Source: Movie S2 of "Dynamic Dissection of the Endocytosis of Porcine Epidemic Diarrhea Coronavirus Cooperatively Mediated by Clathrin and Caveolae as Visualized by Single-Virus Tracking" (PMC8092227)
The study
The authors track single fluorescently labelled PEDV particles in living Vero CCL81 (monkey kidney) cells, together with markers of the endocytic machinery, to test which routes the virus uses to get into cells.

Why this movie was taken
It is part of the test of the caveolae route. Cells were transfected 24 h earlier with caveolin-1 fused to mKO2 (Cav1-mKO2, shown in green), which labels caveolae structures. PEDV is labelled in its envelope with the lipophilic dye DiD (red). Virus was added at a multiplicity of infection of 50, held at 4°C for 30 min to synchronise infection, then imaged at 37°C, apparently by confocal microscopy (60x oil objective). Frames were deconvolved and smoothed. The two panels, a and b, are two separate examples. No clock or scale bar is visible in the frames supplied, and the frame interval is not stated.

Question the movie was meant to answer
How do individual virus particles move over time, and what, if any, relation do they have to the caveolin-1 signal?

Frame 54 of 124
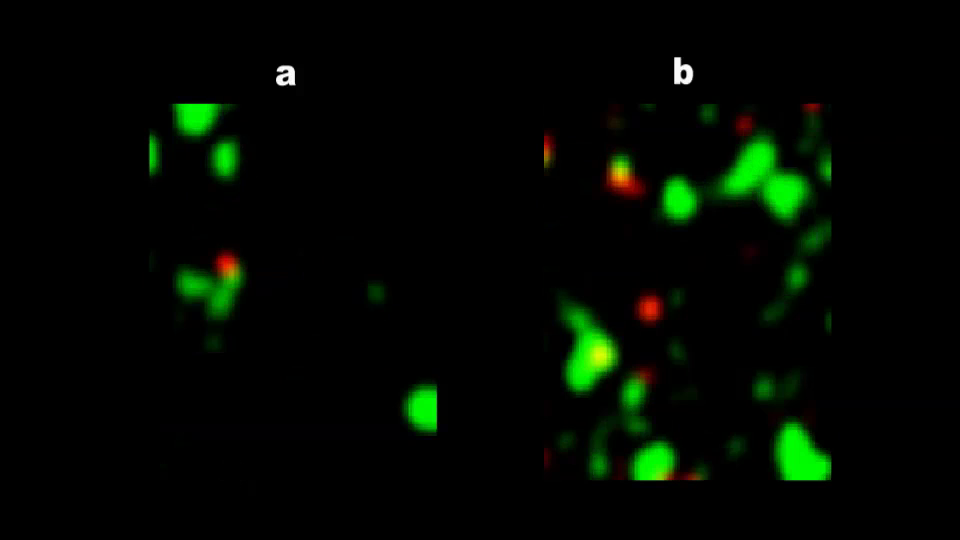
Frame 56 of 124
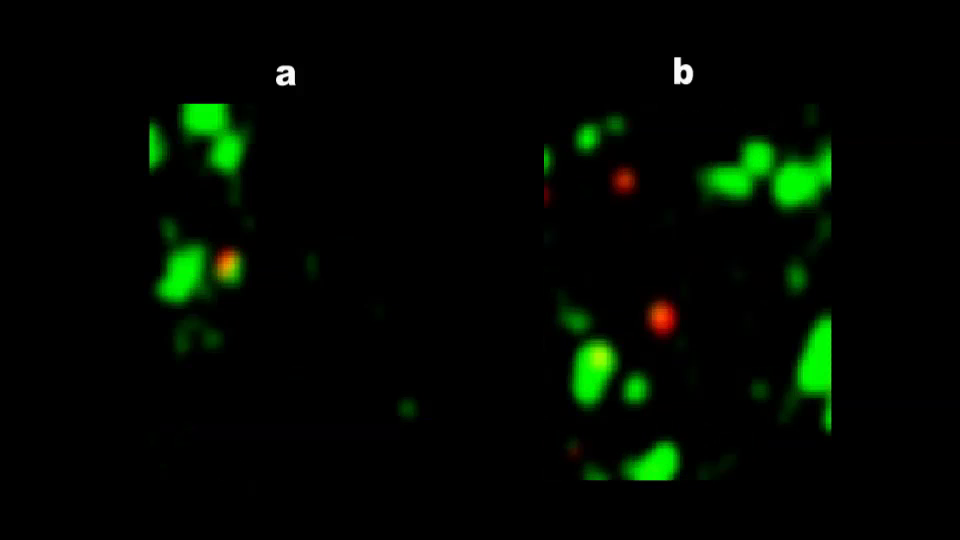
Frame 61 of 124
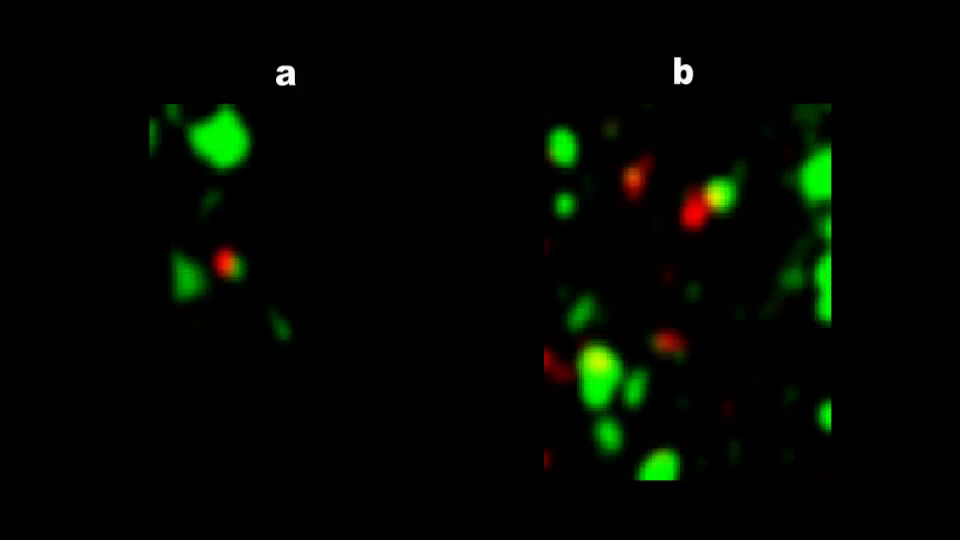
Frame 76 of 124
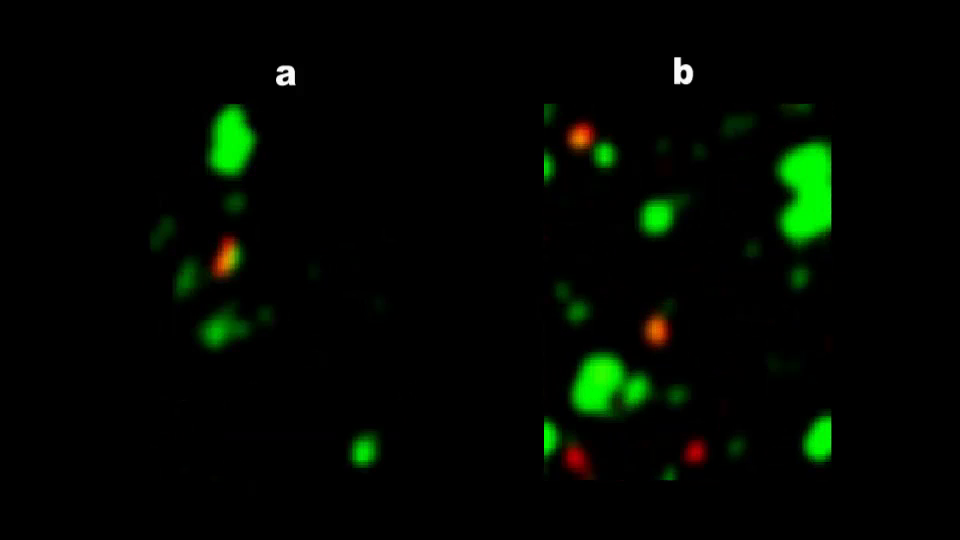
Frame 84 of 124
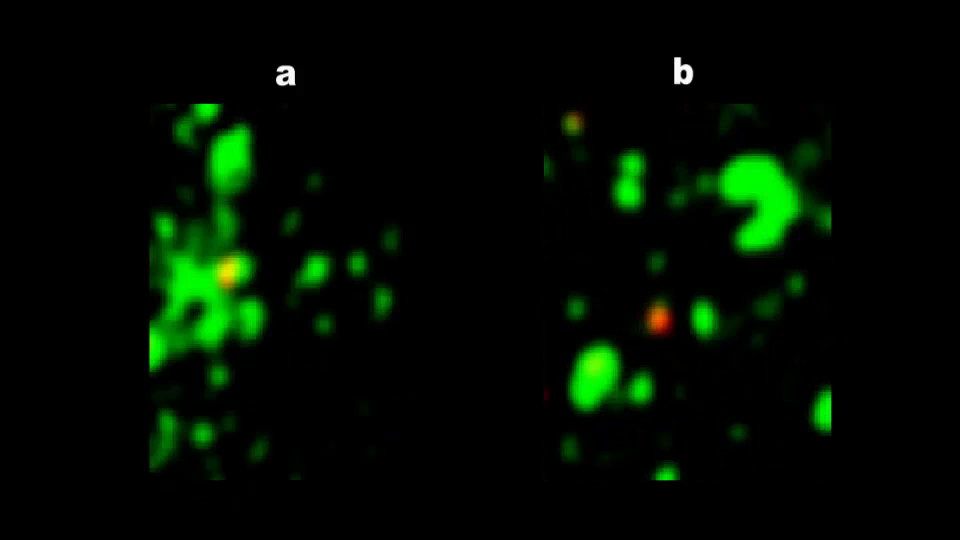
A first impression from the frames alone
A tethered PEDV particle gains a caveolin-1 patch in place, then leaves its site with the patch still on it. Seen: the virion stays almost fixed without Cav1 until about frame 51. Cav1 first overlaps it at about 51-54 and persists as a patch. The virion then leaves its site with the patch (frame 92) and is seen with it farther away (frame 94) and probably again at 99. The steps seem to lengthen after release. Inference: caveolin gathers at a bound virion before a vesicle is freed onto a motor track. The order (bind, recruit, release) is more informative than overlap alone. Identity across the jumps is only probable, and neither depth nor pinching-off is visible.

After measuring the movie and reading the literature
Caveolin gathers on bound virus, then both move
In one tracked example, a virus particle stuck in place gains a caveolin spot and about a minute later a matching virus-and-caveolin pair is seen farther and farther away, which the source paper already shows, plots and interprets as entry by caveolae.

What could not be tested comes first: no movie here records depth, scission or motor use, and identity across the long hops is only probable. The full sequence was clean in 1 of 4 Cav1 examples.

The observation itself is real. Panel a holds 40 distinct images, about 3.86 s apart, and is frozen after frame 99. The bound virion had almost no caveolin-1 in 20 of 20 images. Signal appeared at frame 51 and reached 30 or more in 12 of the next 13 images, although it fluctuated. No previously negative control site persisted similarly. The virion's small steps did not change after the gain (3.4 and 3.7 px). From frame 91 a single matching pair appeared 32, 88, 44 and 94 px from its previous position, with caveolin at each stop; at frame 94 this match is only moderately specific. Red intensity was steady.

Several results weaken the interpretation. Green area in the whole panel rose 4.1-fold between frames 81 and 84, the largest of 39 transitions, shortly before departure. I inferred a possible focus or cell-surface change. I withdraw the idea that image correlation also singles out this moment: nine transitions were equally poor, including those at the caveolin gain.

The other examples are mixed. In S4b, caveolin was present in 0 of 6, then 16 of 16, then 0 of 27 images; the particle drifted during overlap but made no long hop. This is the abortive outcome in Fig. 8. In S2b, signal was intermittent before becoming continuous, and there is one candidate hop in the last image with weak caveolin. S5b was caveolin-positive almost from the start and tracking failed. Thus caveolin gain does not by itself predict departure, and 'then leaves with the patch' rests on one particle.

The source paper already makes the claim. Fig. 4A-F follows this particle, with the rise near 77 s preceding the velocity rise. The text adds that caveolin, unlike clathrin, does not decrease at entry, and Fig. 12 draws the sequence. Dominant-negative caveolins reduce uptake in bulk, but do not test this event. The movie cannot distinguish caveolin assembling around the virion from a ready-made vesicle joining it. Scale bar, track axes and plotted MSD do not agree under my readings; this is a query, since the analysis window is not given.

Nearest other opened work, PMC6362069, shows restricted then directed PEDV motion along microtubules. Nothing new remains: observation confirmed, interpretation partly supported, reported in the source.

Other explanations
1. A ready-made mobile Cav1 structure joins the virion, with no assembly at the site. About 40% as the manner of gain; it overlaps with the best explanation. For: patch off-centre by 2-6 px and variable, next to a Cav1 mass. Not distinguishable here.
2. Identity swap during hops of 44-94 px: about 15%. For: a second red particle enters at frame 94, and low frame-94 specificity (14.5%). Against: one matching pair per image and steady red.
3. Focus or cell-surface shift at 81/84 creates or triggers the apparent departure: about 25%. For: 4.1-fold green area step. Against: small lateral shifts and a persisting top blob; the gain came 13 images earlier. Brightness rescaling alone fits poorly: 46% of newly green area had been black and the top blob did not brighten.
4. Bleed-through or chance overlap: under 5% for the gain.

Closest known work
PMC8092227 (source, opened): same particle, order and conclusion; nothing is left as new except caveats. PMC6362069 (opened, passages): single PEDV in Vero cells, restricted near the membrane then directed along microtubules; my search for 'caveol' in it returned only a reference. PMC7011528 (opened, passages): PEDV entry needs caveolin-1 among other factors, by inhibitors, siRNA and fixed imaging. PMC7291293 (review, opened, passages): reports single-virus tracking of TGEV with both routes, and SV40 leaving the membrane in caveolar vesicles; the primary papers were not opened. PMC4921483 (abstract only, not opened): tagged or overexpressed Cav1 can behave abnormally.

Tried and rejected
Bleed-through and chance overlap for the gain rejected. Lateral drift rejected as cause of departure. Pure rescaling at 81/84 fits poorly. My earlier claim that the correlation drop at 81/84 marks a unique break is withdrawn: 9 of 39 transitions are as low; only the area step is unique. The product of chance fractions in a check is not used because images are not independent. S2b nearest-object tracking was replaced; S5b tracking failed at some images. S4a is a clathrin example and was not used.

